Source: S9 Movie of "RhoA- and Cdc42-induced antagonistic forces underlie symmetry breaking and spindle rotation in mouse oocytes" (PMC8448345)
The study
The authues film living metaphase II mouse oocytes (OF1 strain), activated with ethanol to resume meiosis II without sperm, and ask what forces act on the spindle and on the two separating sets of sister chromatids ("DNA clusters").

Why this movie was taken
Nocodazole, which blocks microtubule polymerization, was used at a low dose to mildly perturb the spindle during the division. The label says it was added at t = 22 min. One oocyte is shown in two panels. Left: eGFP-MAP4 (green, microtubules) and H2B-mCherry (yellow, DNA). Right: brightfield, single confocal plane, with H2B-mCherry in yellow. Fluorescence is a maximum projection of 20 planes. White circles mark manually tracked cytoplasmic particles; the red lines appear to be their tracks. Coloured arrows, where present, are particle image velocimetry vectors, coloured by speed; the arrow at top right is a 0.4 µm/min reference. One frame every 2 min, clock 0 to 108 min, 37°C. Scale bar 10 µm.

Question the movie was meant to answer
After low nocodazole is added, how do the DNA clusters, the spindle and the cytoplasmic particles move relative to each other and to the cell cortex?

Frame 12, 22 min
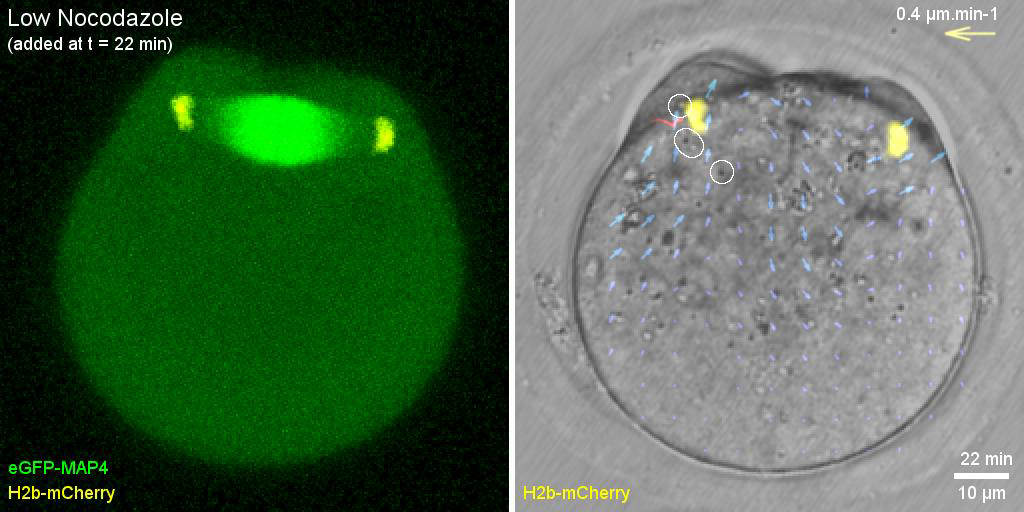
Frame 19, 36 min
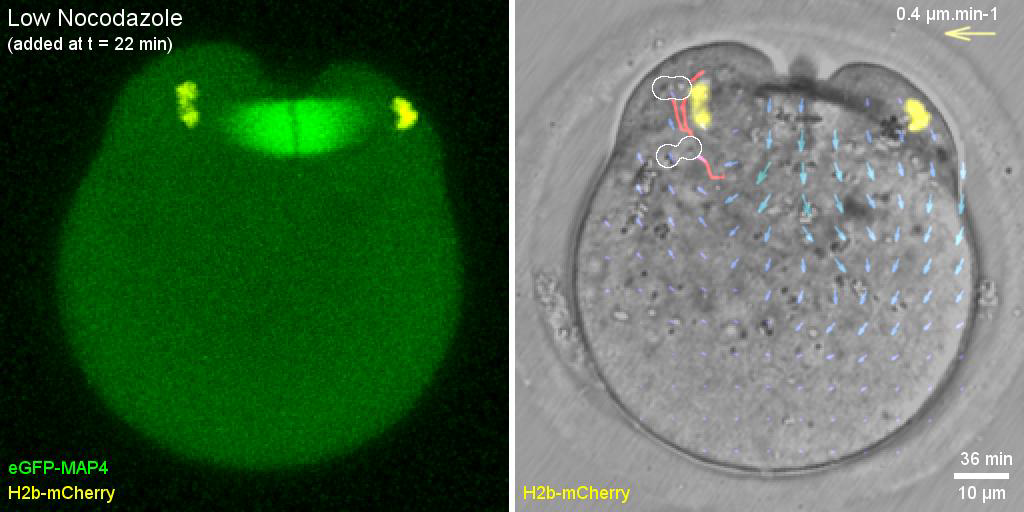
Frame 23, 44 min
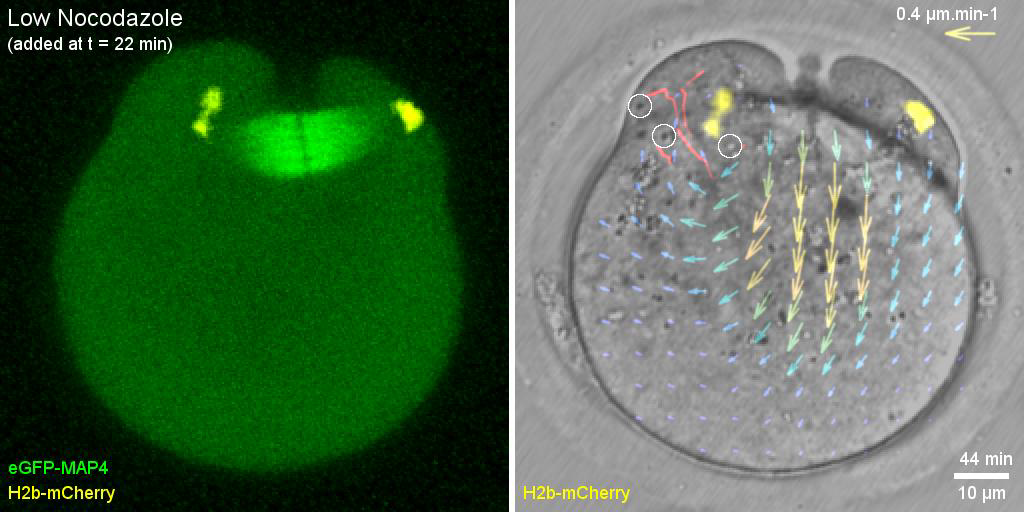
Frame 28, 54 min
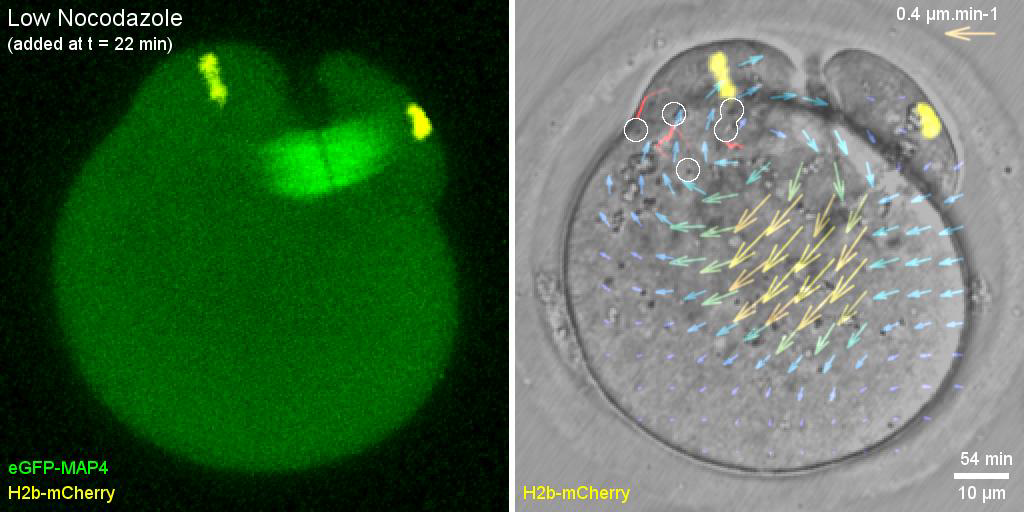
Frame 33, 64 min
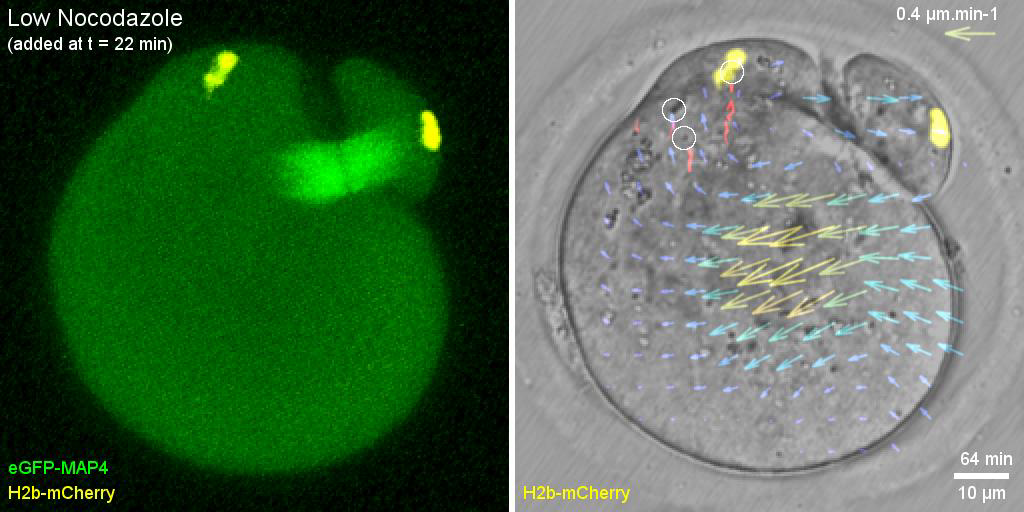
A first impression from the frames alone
Stall, retreat, then a burst toward the cortex faster than nearby particles: release of a restrained cluster. Seen: the first cluster retreats toward the spindle at 42-44 min and pauses to 46 min. It then moves about 6 µm outward, reaching roughly 1 µm/min by 50-54 min. Neighbouring particles move only about 3-4 µm outward, and displayed flow vectors peak near 0.4 µm/min. Its gap to the spindle end about doubles while the spindle sinks. Inference: links to the spindle yield rather abruptly, and a cortical pull or local actin flow then acts on the freed cluster. Drag by slower cytoplasm alone would not give a faster cluster. Low nocodazole is a plausible but unproven cause of the weak link.

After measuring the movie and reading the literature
Freed chromosomes jump to the egg's edge
In the one nocodazole-treated mouse egg filmed, a chromosome set stalls, breaks away from the spindle and moves about 7 µm to the cell edge, briefly outrunning nearby cytoplasm; the authors already report and plot the breakaway and return, and the cause of the extra speed is untested.

What cannot be tested here comes first: there is one oocyte, a 2-min interval, no actin or force readout, and no second nocodazole movie. Cause and mechanism are therefore inferred.

While this oocyte divides, its furrow pushes the spindle inward and each chromatid cluster sits under its own protrusion. Normally one cluster is carried into the egg, as in the untreated S2 movie. Here the inner cluster lags, drifts inward, then returns to the cortex.

That event is real. Distance to the outline rises from 9.4 to 12.1 µm between 40 and 44 min and falls to 4.8 µm by 56 min; the largest step is 1.48 µm/min against an SD of 0.24 outside the burst. The gap to the spindle end grows from 11.1 to 20.6 µm between 42 and 54 min, helped by the sinking spindle. The retreat is weak: one largely sideways step with tilting.

Does the cluster outrun its surroundings? The drawn vectors cannot say, because the Methods smooth Fig 5E over nine time points. Unsmoothed patch matching can: between 46 and 52 min, 0 of 64 overlapping matches near the cluster were as fast as it. From 52 min the lead fades (7 of 24, 2 of 13, 13 of 21). Against the reader, the limited particle travel depends on the window: over 46-58 min the particle beneath covers 6.7 µm and the cluster 7.5. The lead is brief.

This test weakened my first reading, simple advection after release. Circled particles had passed the held cluster at about 0.7-0.9 µm/min, but they were chosen by hand, and patch medians at 36-46 min are near zero. A direct pull or recoil is now somewhat favoured over advection, about 45 to 30%. Fast flow hidden under the DNA overlay or outside the brightfield plane remains possible.

'Abrupt yielding of links' is not seen. MAP4 beside the cluster is already at background before the burst, and an attached cluster in S2 has a similar dim zone.

The paper reports this event as its central nocodazole result. Fig 5A labels the cluster detached and Fig 5B plots the rise and sharp fall for this oocyte, 12 min later on its clock. Fig 5D-E show particles and local flow. The text attributes it to cortical attraction, most likely by flow, and a referee asked whether flow is really the force. Low-dose nocodazole also brings unsegregated chromosomes to the membrane in PMC7162913. What is left as new is a brief speed excess, n = 1, with an untested cause.

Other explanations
Within the release account, for the extra speed:
1. Direct cortical pull or elastic recoil added to flow: about 45%. For: 0/64 patches as fast at 46-52 min. Against: essentially one large step, one oocyte, no force or actin readout.
2. Release followed by advection in fast, very local flow that the patches miss: about 30%. For: the trailing particle later reaches 0.9-1.1 µm/min and covers 6.7 against 7.5 µm; pixels under the DNA overlay are masked; brightfield is one plane while DNA is a 20-plane projection. Against: a check.
3. Reshaping, z-rotation or projection: about 10%. Against: top and bottom DNA edges rise together at 46-52 min (89 to 63, 133 to 109 px), and the paper's automated 3D-tracked dIn falls about 13.5 to 7.5 µm (Fig 5B). It may explain part of the 42-44 min retreat.
4. Cell or stage drift: under 5%. Cortex above the cluster stays at y 43-46 px during 42-60 min.
The remainder is undetermined.

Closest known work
PMC8448345 (opened; source) is nearest: same oocyte, detachment, retreat and fast return (Fig 5A-B), same attraction reading. Left as new: only the time-resolved speed comparison of cluster and cytoplasm, n = 1.
PMC7162913 (passages opened): low-dose nocodazole in activated mouse MII oocytes; unsegregated chromosomes move closer to the membrane and enter the polar body. Same drug and outward motion; no segregation, detachment or speed comparison.
PMC3179692 (passages opened): chromosomes induce cortical caps and protrusion independently of the spindle, including in nocodazole. Same force idea; no released cluster.
Yi et al. 2011 is known only through citations; not opened.

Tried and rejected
Cluster tracks in checks were clipped at y=60 and a check took in the text label; redone in a check. Automated S6 cortex distances failed (zero distances, impossible jumps). Block matching without a consistency check was replaced by checks. MAP4 loss as a rupture marker rejected. My first reading, that plain advection best explains the speed, was weakened by a check and lowered. Isolated fast matches before the burst (up to 1.45 µm/min at 36-38 min) may be false matches; they also show that the search can return such speeds.

